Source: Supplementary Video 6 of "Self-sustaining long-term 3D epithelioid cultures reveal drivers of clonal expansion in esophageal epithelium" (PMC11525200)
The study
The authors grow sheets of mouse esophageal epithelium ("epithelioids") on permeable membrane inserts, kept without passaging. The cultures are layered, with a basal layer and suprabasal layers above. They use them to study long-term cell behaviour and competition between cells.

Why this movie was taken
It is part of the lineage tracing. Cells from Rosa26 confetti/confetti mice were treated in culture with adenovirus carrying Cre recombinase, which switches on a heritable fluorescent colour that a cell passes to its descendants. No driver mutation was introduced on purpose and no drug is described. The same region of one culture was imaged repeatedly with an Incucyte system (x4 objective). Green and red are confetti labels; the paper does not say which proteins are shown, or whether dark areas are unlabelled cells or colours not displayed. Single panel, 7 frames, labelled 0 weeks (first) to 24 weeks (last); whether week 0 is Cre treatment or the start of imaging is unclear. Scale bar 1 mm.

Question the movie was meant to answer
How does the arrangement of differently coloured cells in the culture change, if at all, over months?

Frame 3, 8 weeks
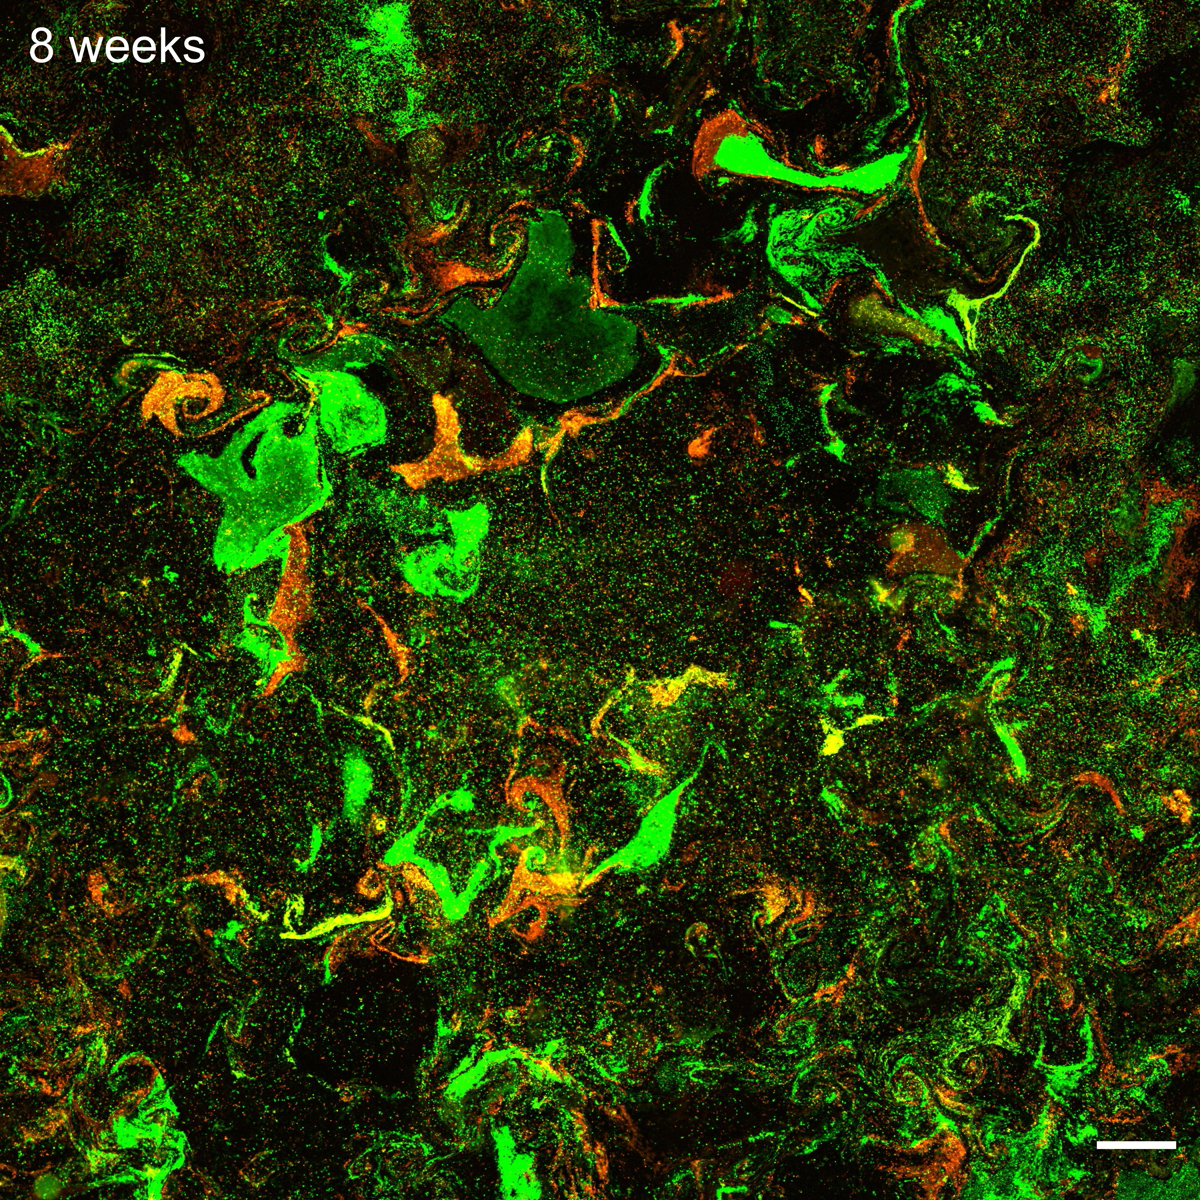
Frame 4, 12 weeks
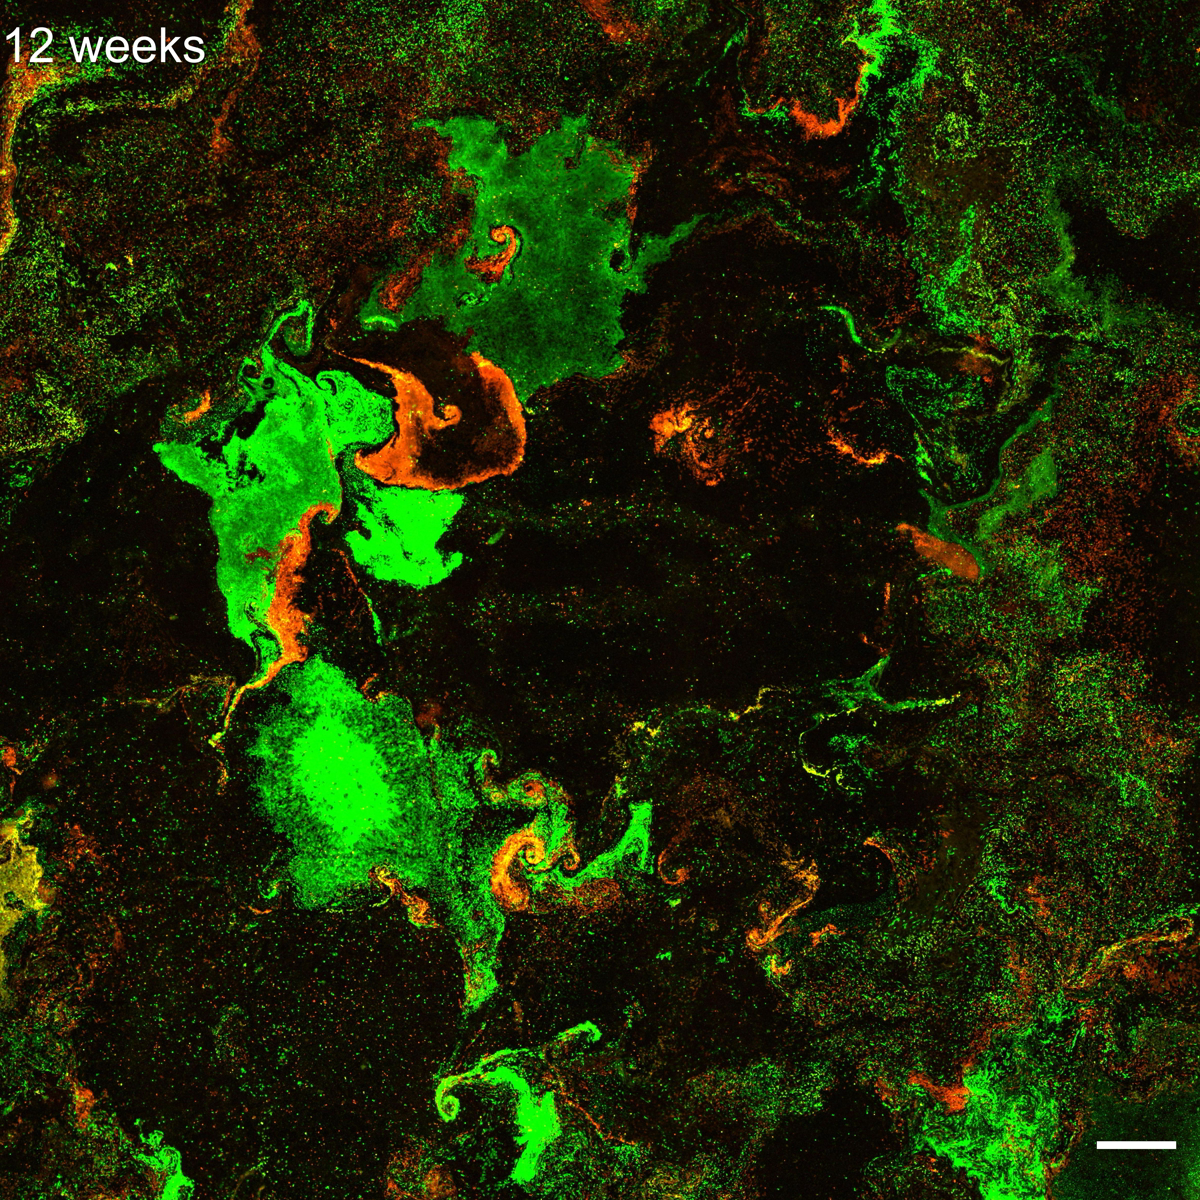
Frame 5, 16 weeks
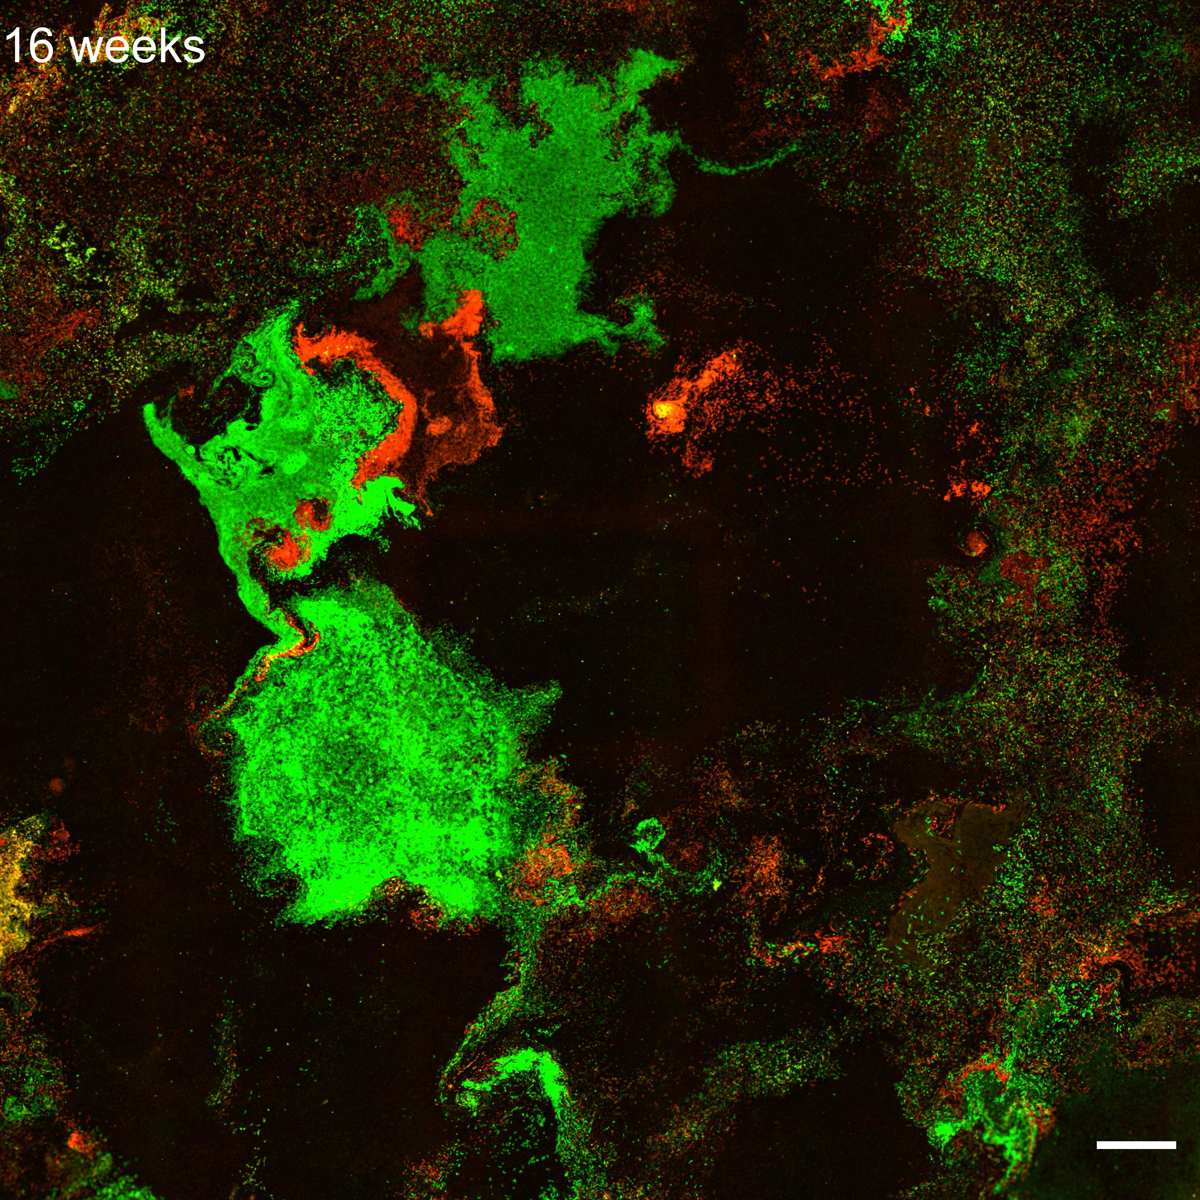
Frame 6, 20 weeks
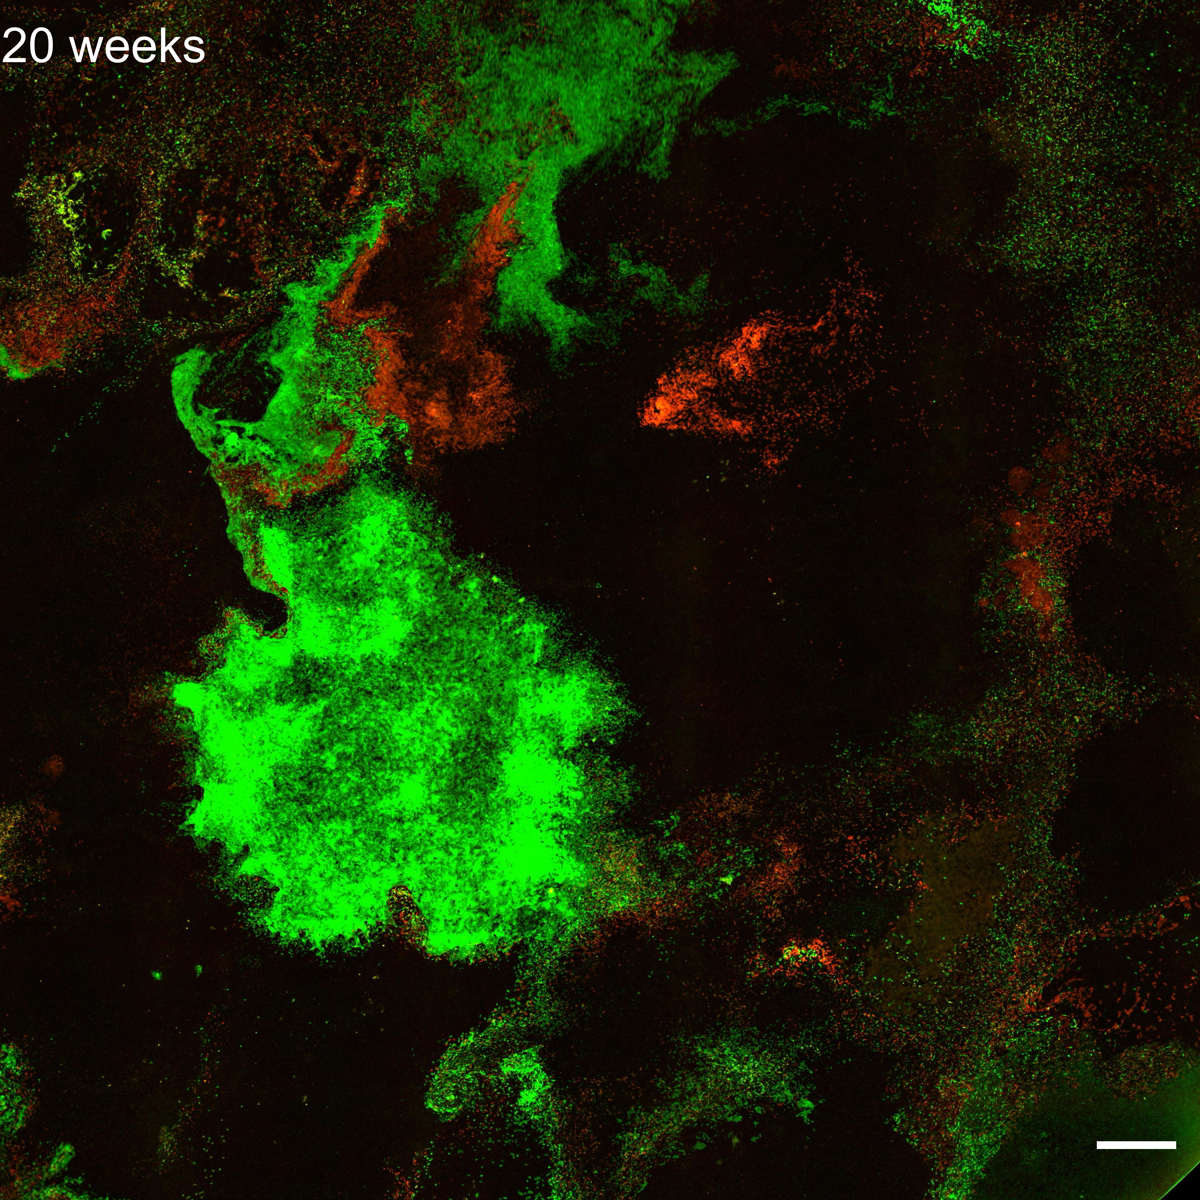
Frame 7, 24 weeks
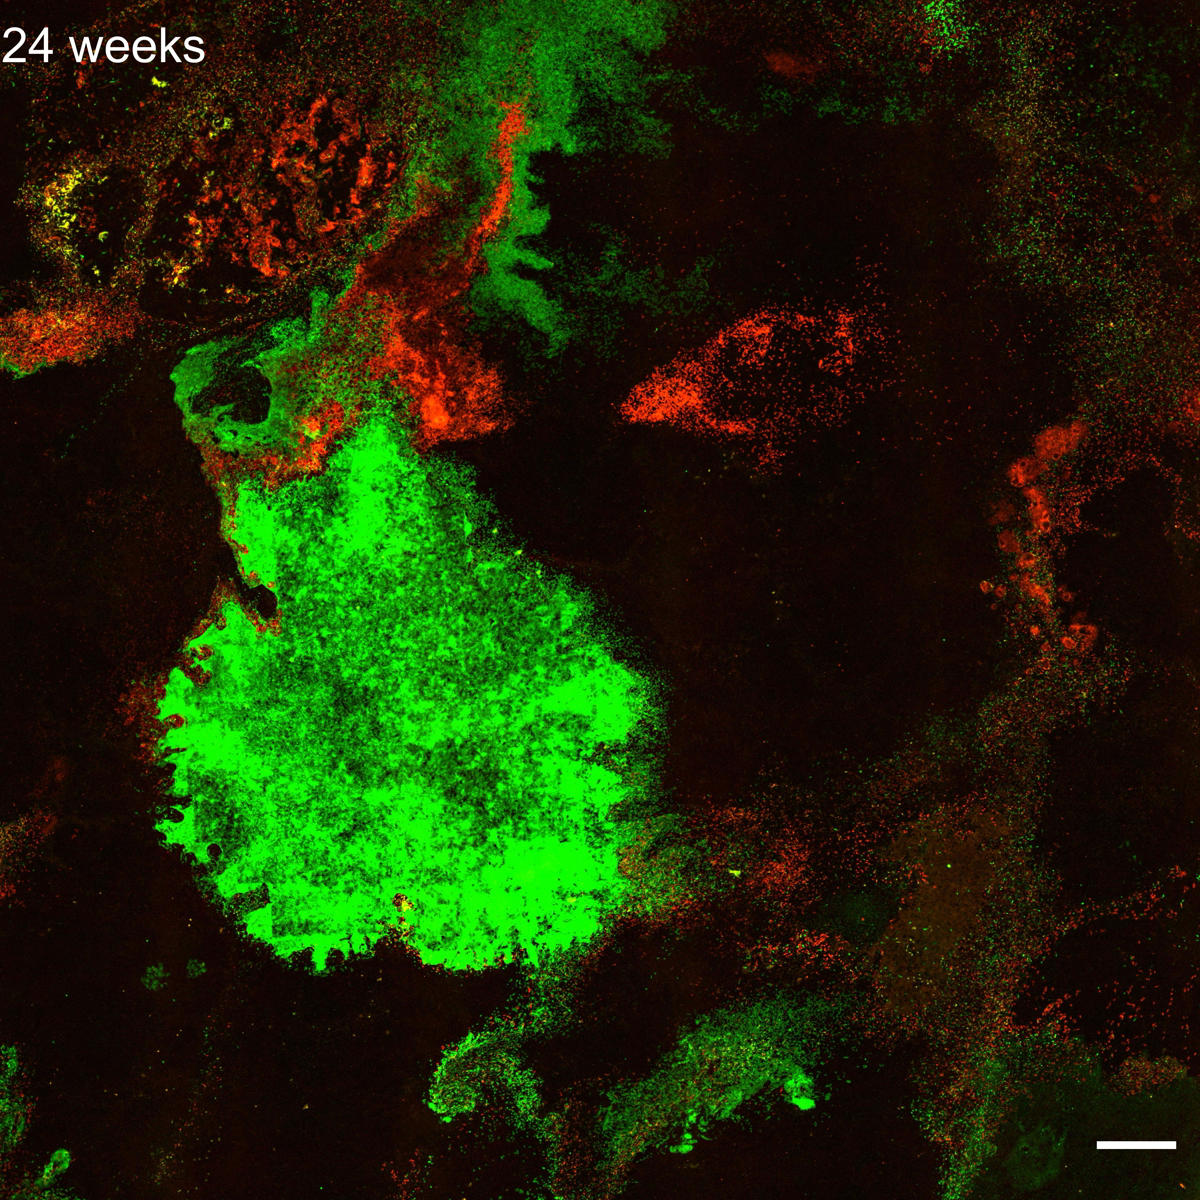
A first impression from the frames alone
Tiny neighbouring lineages appear to pin the dominant front at fixed points for 8 to 12 weeks. Seen: at 12 weeks a small curled patch of the other label lies just below the compact dominant patch. At 16, 20 and 24 weeks a notch holding mixed and other-label cells sits at almost the same place while the front advances around it and starts to close it in. A left notch likewise persists where the tail of an other-label strand lay at 12 weeks. Known: equal or fitter neighbours stop a competitive front, and clones in the esophagus can become neutral where they meet others of similar fitness. Inference: these few cells may carry a matching advantage, or adhere differently. A membrane defect or scar could also pin the front. Survival of such a small group beside a lineage that gained about 25 mm² is unexpected if the winner is fitter than everything.

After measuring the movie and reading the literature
Surrounded cells lose ground to a growing patch
In one culture, a small group of differently coloured cells sits in a dent in the edge of a spreading green patch for 12 weeks, but the group shrinks by more than half and is nearly cut off, so it looks more like a neighbour being slowly surrounded than one that fixes the edge in place.

What could not be tested comes first: with frames four weeks apart and no depth, nobody can say from this movie whether the same cells stay in the dent, whether they are basal, or how fit they are.

A green-labelled patch spreads over months. The first reader saw two dents in its edge and proposed that small lineages there pin the front. One of the two survives checking as a dent that keeps other-label cells in 4 of 4 frames. The left one was mostly other-label at 16 weeks, almost wholly dark at 20 and partly red-rimmed at 24, and it shifted by about 0.66 mm.

The lower dent is not fixed. Its head moved about 0.5 mm while the neighbouring margin moved about 0.7 mm; the right side of the patch moved 3.1 mm. Other-label area fell from 0.30 to 0.12 mm2, and by 52-73% in 9 of 9 threshold pairs. By 24 weeks green had nearly closed behind the head. Green covered 0.98 of the 16-week dent by 20 weeks and 0.83 of the 20-week dent by 24 weeks.

Several measurements go the other way. The margin did pass the head, which ended deeper behind it. The dent lost less label than 3 of 4 comparison windows. Its label was overrun less than other label in 2 of 3 intervals, though more in the last. A local lag is therefore real; its cause is unknown.

Dents do not require other-label neighbours: 9 of 16 edge dents at 24 weeks have almost none, and 2 of the 4 that partly persist from 20 weeks have almost none. Against that, 6 of 16 are mostly filled with it. In Video 8, a red area in a concavity also lags, yet the concavity recedes by about 0.41 mm and the red falls by over 90% in six weeks. That is 1 of 5 movies, and two of the five end too early.

The source paper makes survival unsurprising: 80% of 351 single-colour areas shrink, some still slowly at week 19, and about a fifth remain at week 20. The same frames are Fig. 5g, where this dent is not discussed.

My reading, at about 65%, is a shrinking neighbour being slowly surrounded. Seen: presence, lag, shrinkage and partial enclosure in one notch of one culture. Inferred: cell identity and cause. Registration before week 20 is unverified. Frequent imaging of the enclosed group beyond 24 weeks, with a basal marker, would decide most of it.

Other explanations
1) Notch cells match the dominant lineage in fitness (first reader). FOR: local lag; less label loss than 3 of 4 comparison windows. AGAINST: area more than halves and the group is split; a neutral group can also shrink by drift, so weakened, not excluded. Likelihood 0.10.
2) Membrane flaw, scar or fold. FOR: lag near one spot. AGAINST: head moves about 0.5 mm (12-20 wk registration unverified), no mark seen; no transmitted light or depth to test. Likelihood 0.08.
3) Uneven or fingered front, with label trapped by chance. FOR: 9 of 16 edge dents at 24 wk have almost no other label, and 2 of 4 partly persisting dents have almost none. AGAINST: 6 of 16 are mostly label-filled, above the rim average of 0.30, and the lower notch begins at an existing patch. Likelihood 0.12 as sole cause for the lower notch; it may explain the left one.
4) Suprabasal leftovers or overlap. FOR: yellow fraction 0.44->0.67; no depth. AGAINST: suprabasal cells turn over, so 12 weeks of label needs a basal source (established knowledge); yellow strands already present at 12 wk. Likelihood 0.05 as sole cause.

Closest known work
Nearest: PMC11525200 (source; opened). Same frames and the same class of event, a shrinking SCA beside a growing one; the dent and its near-enclosure are not described. PMC9925379 (opened): Notch1 mutant clones in mouse esophagus expand by making edge wild-type cells stratify, and its model lets fit clones become neutral on meeting similar fitness; no single front is followed round a residual group in the passages read. PMC4690605 (opened): an obstacle dents a phage front and the kink heals; same geometry, inert obstacle. PMC6513619 (opened): bacterial fronts pinned by rough substrate. PMC7116672: tried, not in open collection, not used. Left as new: only the measurement of this one dent.

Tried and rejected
Background registration: informative only for 20-24 wk. Saturation artefact: rejected by red alone. My earlier statement that most of about 20 dents lack label was too strong: interior holes and the island were included; restricted to edge dents it is 9 of 16. My earlier statement that area falls throughout in every threshold pair fails for one of nine in the wider window. Left notch as the same strand: rejected on contents and position. A label-resists-overrun test gave a mixed result, 2 of 3 intervals for and 1 against. Five searches gave no report of this exact event in the results listed, which is not proof of absence.

